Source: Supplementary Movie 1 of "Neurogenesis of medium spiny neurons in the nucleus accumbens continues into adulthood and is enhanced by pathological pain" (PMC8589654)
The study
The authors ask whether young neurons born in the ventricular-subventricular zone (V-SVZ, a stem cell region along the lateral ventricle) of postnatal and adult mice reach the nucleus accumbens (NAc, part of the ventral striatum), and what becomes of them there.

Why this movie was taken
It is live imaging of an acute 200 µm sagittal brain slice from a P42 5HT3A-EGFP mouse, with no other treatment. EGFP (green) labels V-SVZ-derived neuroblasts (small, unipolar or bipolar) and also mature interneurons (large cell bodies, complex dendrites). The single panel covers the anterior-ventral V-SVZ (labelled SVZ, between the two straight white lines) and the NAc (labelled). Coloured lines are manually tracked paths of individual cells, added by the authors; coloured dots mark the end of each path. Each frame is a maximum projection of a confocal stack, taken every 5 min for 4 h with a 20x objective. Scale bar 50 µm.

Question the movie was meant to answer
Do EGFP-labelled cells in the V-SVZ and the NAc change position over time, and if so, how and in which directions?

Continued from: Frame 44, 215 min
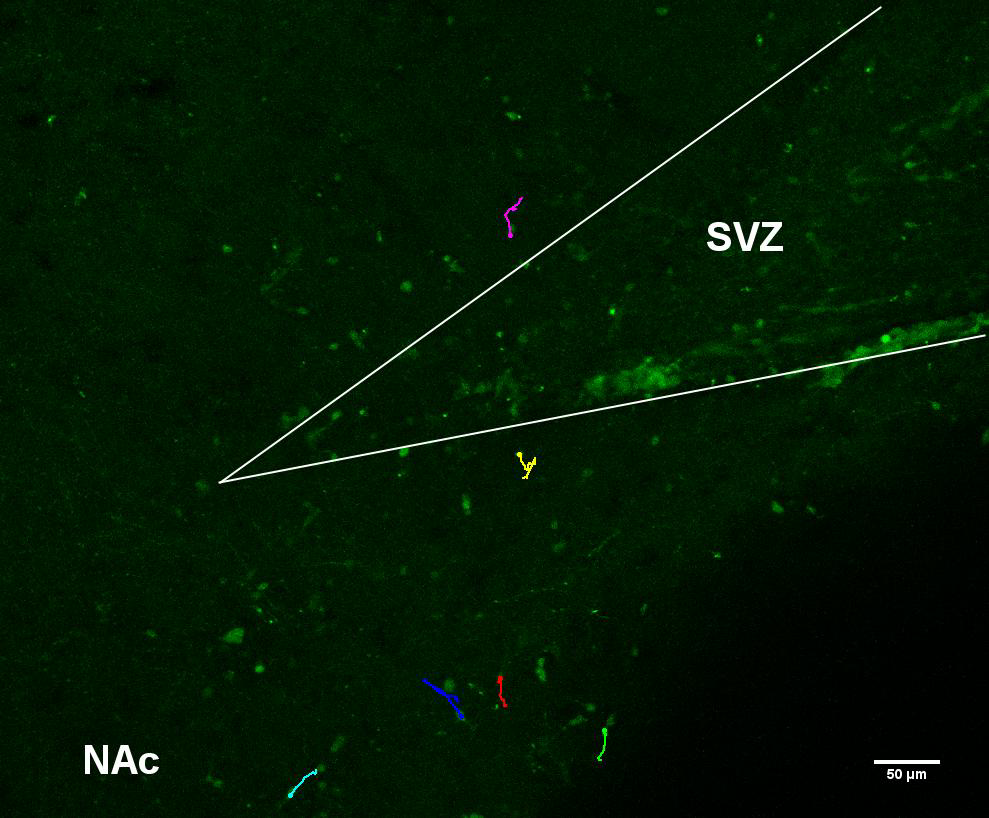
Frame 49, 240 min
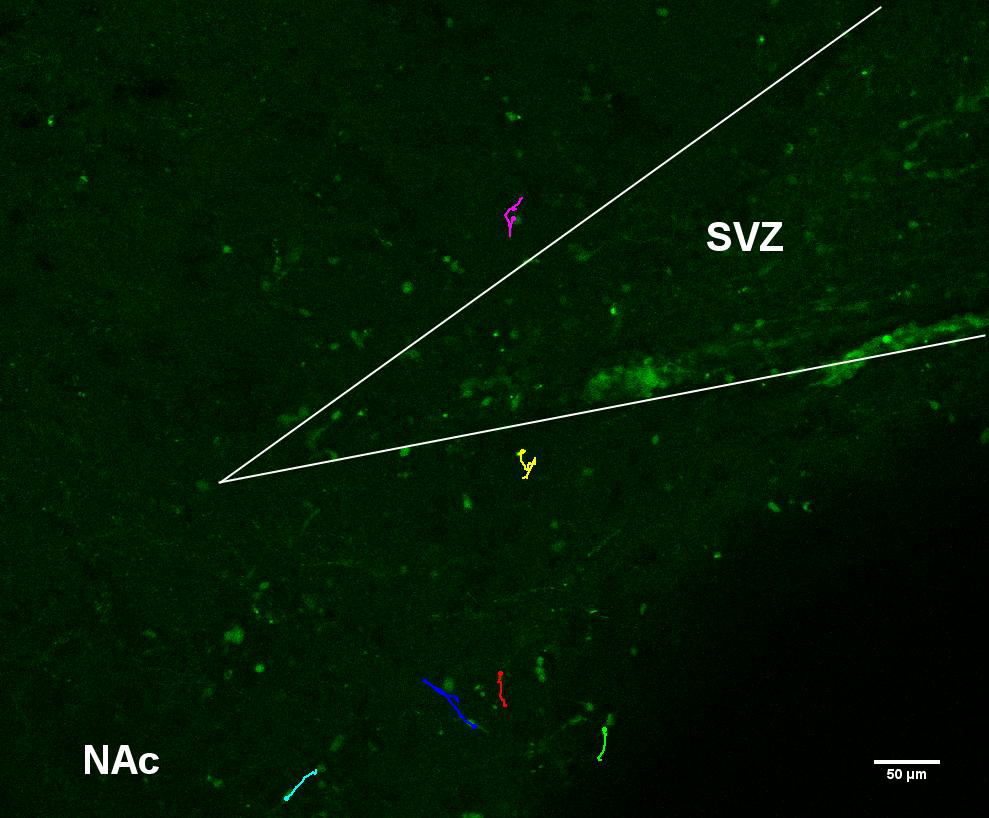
The fast NAc neuroblast resumes migration and keeps the heading it adopted after its reversal, advancing about 12 µm posteriorly and ventrally and ending clearly beyond its starting point. The short leading process that has pointed this way since the reversal is still ahead of it, so the polarity it reset then outlasted a rest of about an hour and a half. The cell dorsal to the V-SVZ does the opposite, retracing about 13 µm away from the border it had approached. The other four move only about 1-4 µm, mostly resting.

At the V-SVZ's ventral border, the wedge fills in and becomes more compact, but its outer tip and the bright cell barely advance. Neuroblasts may be accumulating behind a stalled front, though cells shifting in depth could also explain this, so departure into the NAc remains unproven.

By four hours, all six tracked cells have moved with independent pauses and turns, showing that long-still cells retain motility, without revealing a shared heading or final settlement.

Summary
In the young adult brain, V-SVZ neuroblasts move in chains, while EGFP-positive cells outside it are mostly solitary. Over four hours the chains persisted but their cells kept moving, some anteriorly and some posteriorly. In the posterior ventral strand, one cell travelled about 50 µm anteriorly by 95 min, reached the drawn ventral border and rested there. Dorsal strands broke up and regrouped from about 35 min. From about 190 min the ventral strand extended again, forming by 215 min a wedge across the border; its tip then stalled.

Outside the V-SVZ, the six tracked cells were nearly still for 35 min, then moved on separate schedules. The fastest NAc cell covered nearly 30 µm by 65 min, reversed by 125 min and travelled on by 240 min. Others left rest around 50-55, 110, 145 and 155-185 min. Untracked neighbours staying in place argue against drift. In several cells a leading process is visible ahead of the body, and in two it clearly comes before the body moves. That order fits neuroblasts whose cytoskeleton pulls the nucleus toward a leading process, though neither nuclei nor molecular motors are labelled.

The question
Yes: EGFP-positive cells change position in both regions. The movie answers this clearly for the tracked cells outside the V-SVZ, and partly for the V-SVZ, where cells overlap and none is tracked by the authors. By 240 min the tracked cells lie roughly 18-31 µm from their starts, having moved intermittently in different directions, some reversing; 65, 125, 185 and 240 min show this best. Chain traffic shows at 35, 65 and 95 min, and the border wedge at 215 and 240 min. Many untracked cells stay still. No cell is followed from the V-SVZ deep into the NAc, so origin and final fate remain unanswered.

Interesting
1. The most anterior NAc cell extends a process from about 40-65 min to about 25 µm, yet its body waits until 145 min before moving along it. Apparent rest can be active path-finding. Confidence is high for the order of events and low for the trigger. In other olfactory interneurons, leading-process tension triggers actomyosin contraction at the rear (PMC11790904); imaging calcium and myosin II in NAc cells would test whether that, or tissue resistance, sets the wait.

2. Cells in the posterior ventral strand reach the border early, then form a wedge that meets a stationary branched structure. Neuroblasts may leave as a group along a scaffold, or pile up at a barrier. Confidence is high that cells move along the strand and low in exit, since depth is projected and the border is a drawn line. Photoconverting strand cells while labelling vessels and astrocytes would separate these.

3. Four of the six tracked cells end nearer the V-SVZ than they began, and the fast NAc cell reverses behind a new leading process. NAc neuroblasts may wander rather than simply move outward; in adult V-SVZ slices many motile neuroblasts also move in local exploratory patterns (PMC2780296). Confidence in the displacements is high; confidence in a bias is low, with six hand-picked cells. Automated three-dimensional tracking of all cells against a random-walk model would test it.

